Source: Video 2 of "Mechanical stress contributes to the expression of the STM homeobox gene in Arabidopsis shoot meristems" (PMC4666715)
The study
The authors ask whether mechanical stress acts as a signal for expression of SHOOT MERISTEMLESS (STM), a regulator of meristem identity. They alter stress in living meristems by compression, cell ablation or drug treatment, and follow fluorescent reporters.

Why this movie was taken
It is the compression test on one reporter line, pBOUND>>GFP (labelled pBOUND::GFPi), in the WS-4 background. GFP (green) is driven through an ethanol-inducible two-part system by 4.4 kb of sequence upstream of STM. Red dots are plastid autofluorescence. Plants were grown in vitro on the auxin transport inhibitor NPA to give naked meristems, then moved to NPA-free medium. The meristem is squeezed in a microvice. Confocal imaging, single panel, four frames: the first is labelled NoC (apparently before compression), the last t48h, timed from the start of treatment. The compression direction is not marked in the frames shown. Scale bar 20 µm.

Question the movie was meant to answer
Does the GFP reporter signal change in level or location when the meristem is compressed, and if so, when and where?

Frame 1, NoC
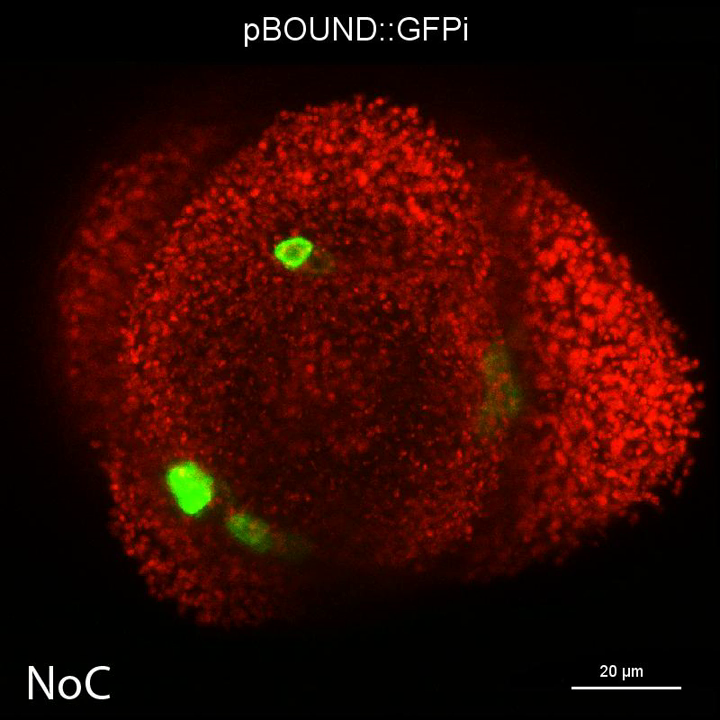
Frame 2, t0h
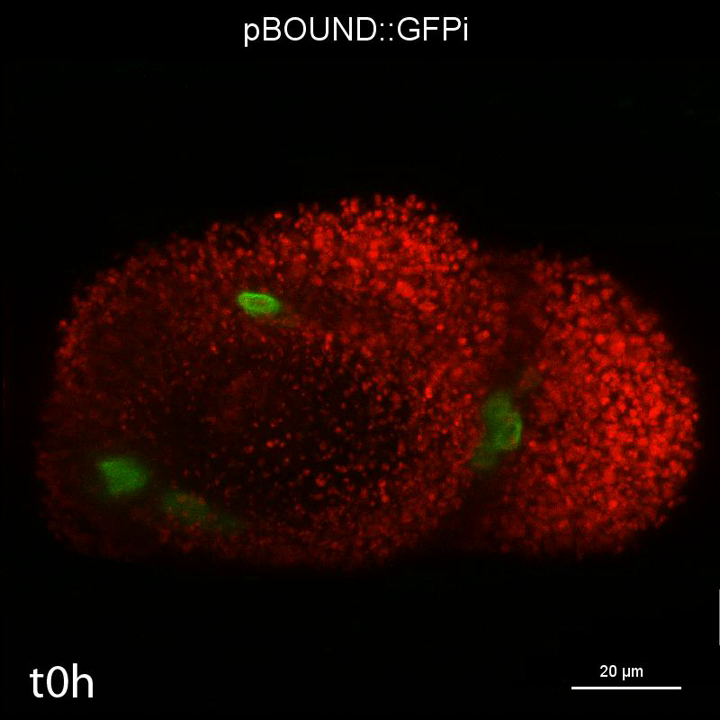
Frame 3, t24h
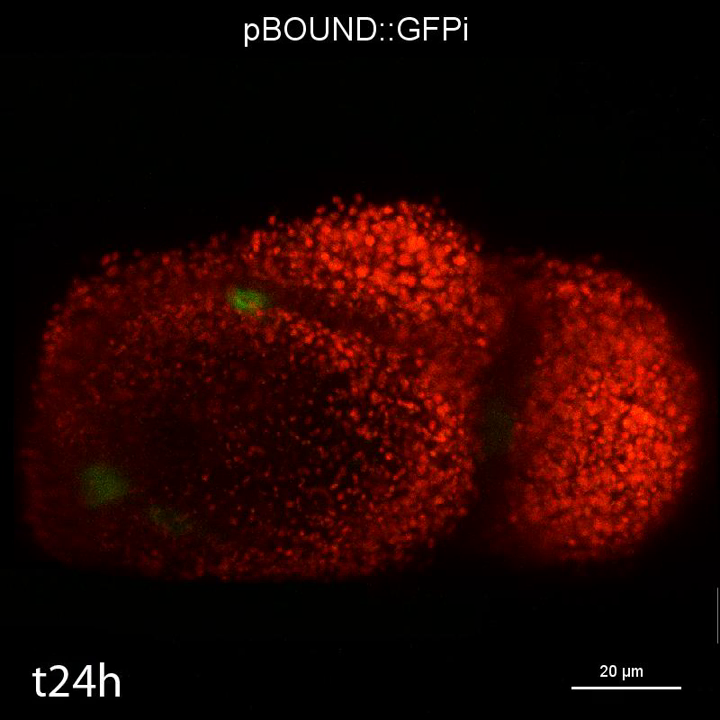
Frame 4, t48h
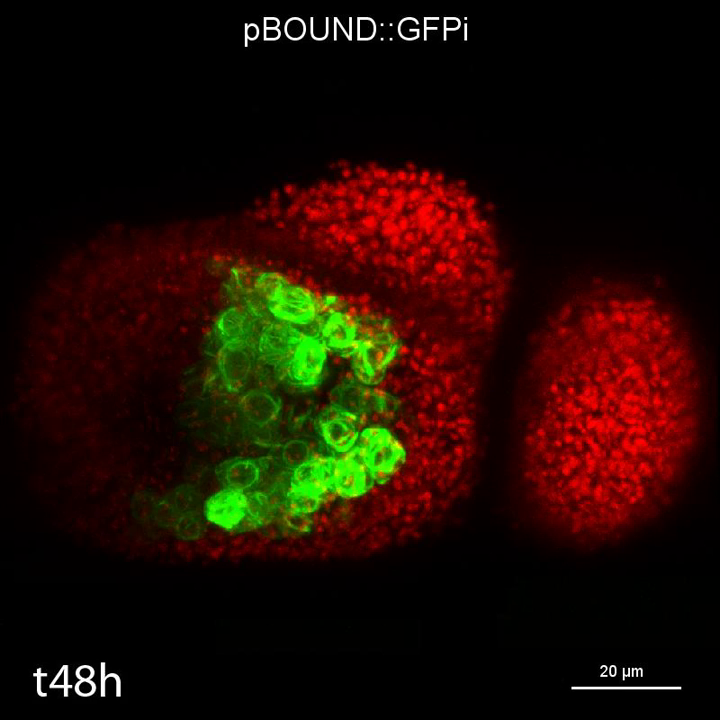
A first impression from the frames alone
Late, switch-like recruitment of many reporter cells. Seen: at t24h only the original sites are faintly positive. At t48h roughly 20 to 30 previously dark cells are strongly positive, too many to be daughters of the few earlier ones. The t48h GFP setting looks less sensitive, so gain does not explain the rise. Known: two-part ethanol reporters lag transcription. Inference: a delayed activation of the 4.4 kb STM upstream sequence under sustained compression, possibly after a threshold is crossed. Re-induction with ethanol or normal organ development after NPA release would also fit, since no uncompressed control or ethanol schedule is shown.

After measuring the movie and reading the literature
Squeezed shoot tip lights up a day late
In the one squeezed Arabidopsis shoot tip filmed here, a few dozen previously dark cells on the dome switched on a boundary reporter between one and two days later; the paper already reports this late rise, and four frames cannot show whether it is a sudden switch.

The STM upstream sequence in this line normally marks the creases between the shoot meristem and its organs. The movie asks whether squeezing changes that pattern. Three tests are missing and cannot be run: an uncompressed sibling of this series, frames between 24 and 48 h, and the ethanol schedule. What follows concerns one compressed meristem; the authors state eleven.

By 48 hours a bright field of a few dozen cells covers part of the dome where there had been a few faint cells. GFP-dominant area goes from 3877 px before compression to 3613 at 0 h, 494 at 24 h and 34716 at 48 h. The size of the jump depends on threshold but exceeds 50-fold in displayed area at every threshold tried.

Display settings do not make it. The green-to-red ratio of plastid autofluorescence falls from about 0.09 to 0.02 in the last frame, so green is shown less sensitively there. After registration, tissue positive at 48 h was dark a day earlier, green 3 to 4 against 125, whichever of ten registrations is used. Of four older sites, two adjoin the new field, one lies about 10 µm away and one, in the cleft beside the largest outgrowth, about 18 µm away. Division of the early cells cannot supply so many in a day (inference).

The same reporter does likewise after ablation in the one movie opened, and a direct STM promoter reporter rises sooner in two of two. The best reading is delayed activation by mechanical perturbation, seen through a reporter that reports late. Cause in this particular meristem remains inferred.

The paper says the same. Figure 5C is this meristem, and the text notes the later onset in this line and a probably indirect response. Controls are listed and said to be parallel, and an immersion control shows no comparable rise.

Ethanol re-induction is weakened but not excluded: a second reporter on the same ethanol system shows no late rise, yet its promoter is different, and the dip at 24 h could be decay after a pulse. Recovery from NPA gives only narrow arcs of signal.

'Switch-like' is untested. Isoxaben produces an intermediate state at 24 h, against a switch; pin1-6 after ablation shows little at 24 h and much at 48 h, which leans the other way. Neither was sampled in between.

The observation is real, its main explanation is already published, and the threshold idea stays open at low probability.

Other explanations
1) Ethanol timing (pulse decaying to t24h, re-induction before t48h): about 12% as main cause. For: green falls from NoC to t24h; schedule not stated. Against: two pPID>>GFP series, built on the same ethanol system, show no late rise in control, ablation or isoxaben panels (Fig 6G, Fig 6 supp 1), though that is a different promoter; the cleft site stays dark 18 µm from the new signal; controls said to be parallel. It may still enlarge the jump. 2) Normal recovery from NPA with new boundaries: about 9%. For: new boundary signal appears over 42 h without compression (Fig 2 supp 1), and the field adjoins 2 of 4 old sites. Against: that signal is a narrow arc, not a field of dozens of cells. 3) Gain, focus or tilt artefact: about 2%; gain runs the wrong way, tilt may shift the apparent position. 4) Clonal expansion of the early cells: negligible for this number in 24 h (inference).

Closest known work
PMC4666715, opened, the only paper opened: same experiment and same meristem, reports the late induction and its delay. Left over beyond it: the t24h dip, the mapping of old sites against new cells (2 of 4 adjoining) and the untested switch idea, none strong enough to be called new. PMC5992597 (STM network, meristem and boundary), not opened: no compression in the abstract opening. PMC12153052 (ectopic CUC3 after H3K27me3 removal), not opened: chromatin editing, not force. PMC13606033 (alc inducible system), not opened: reporter technology only. No independent paper on this effect appeared in six searches, which cover titles and abstracts of open papers only.

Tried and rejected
Gain or contrast as cause: rejected, plastid green/red drops at t48h. Weak hidden signal at t24h in the future patch: not found in the original or nine further registrations. A single fold value ('137-fold'): withdrawn, it varies 114 to 340 with threshold. Automatic cell count: unreliable, 18 blobs against 30-40 by area; the 55-112 from a check assumed cells that were too small, and its peak finder gave 17. Video 4 frame 2 'positive' pixels: checked, they are near-white (mean RGB about 201, 205, 200) at the arrowheads, not GFP. Video 4 plastid ratio at 41 h (0.33) is not a usable gain reference, because bright GFP and orange debris share that frame; gain there is therefore unchecked. My earlier wording that pin1-6 ablation is clearly intermediate at 24 h is narrowed: Fig 7 supp 2 shows some spread, Fig 7F hardly any.

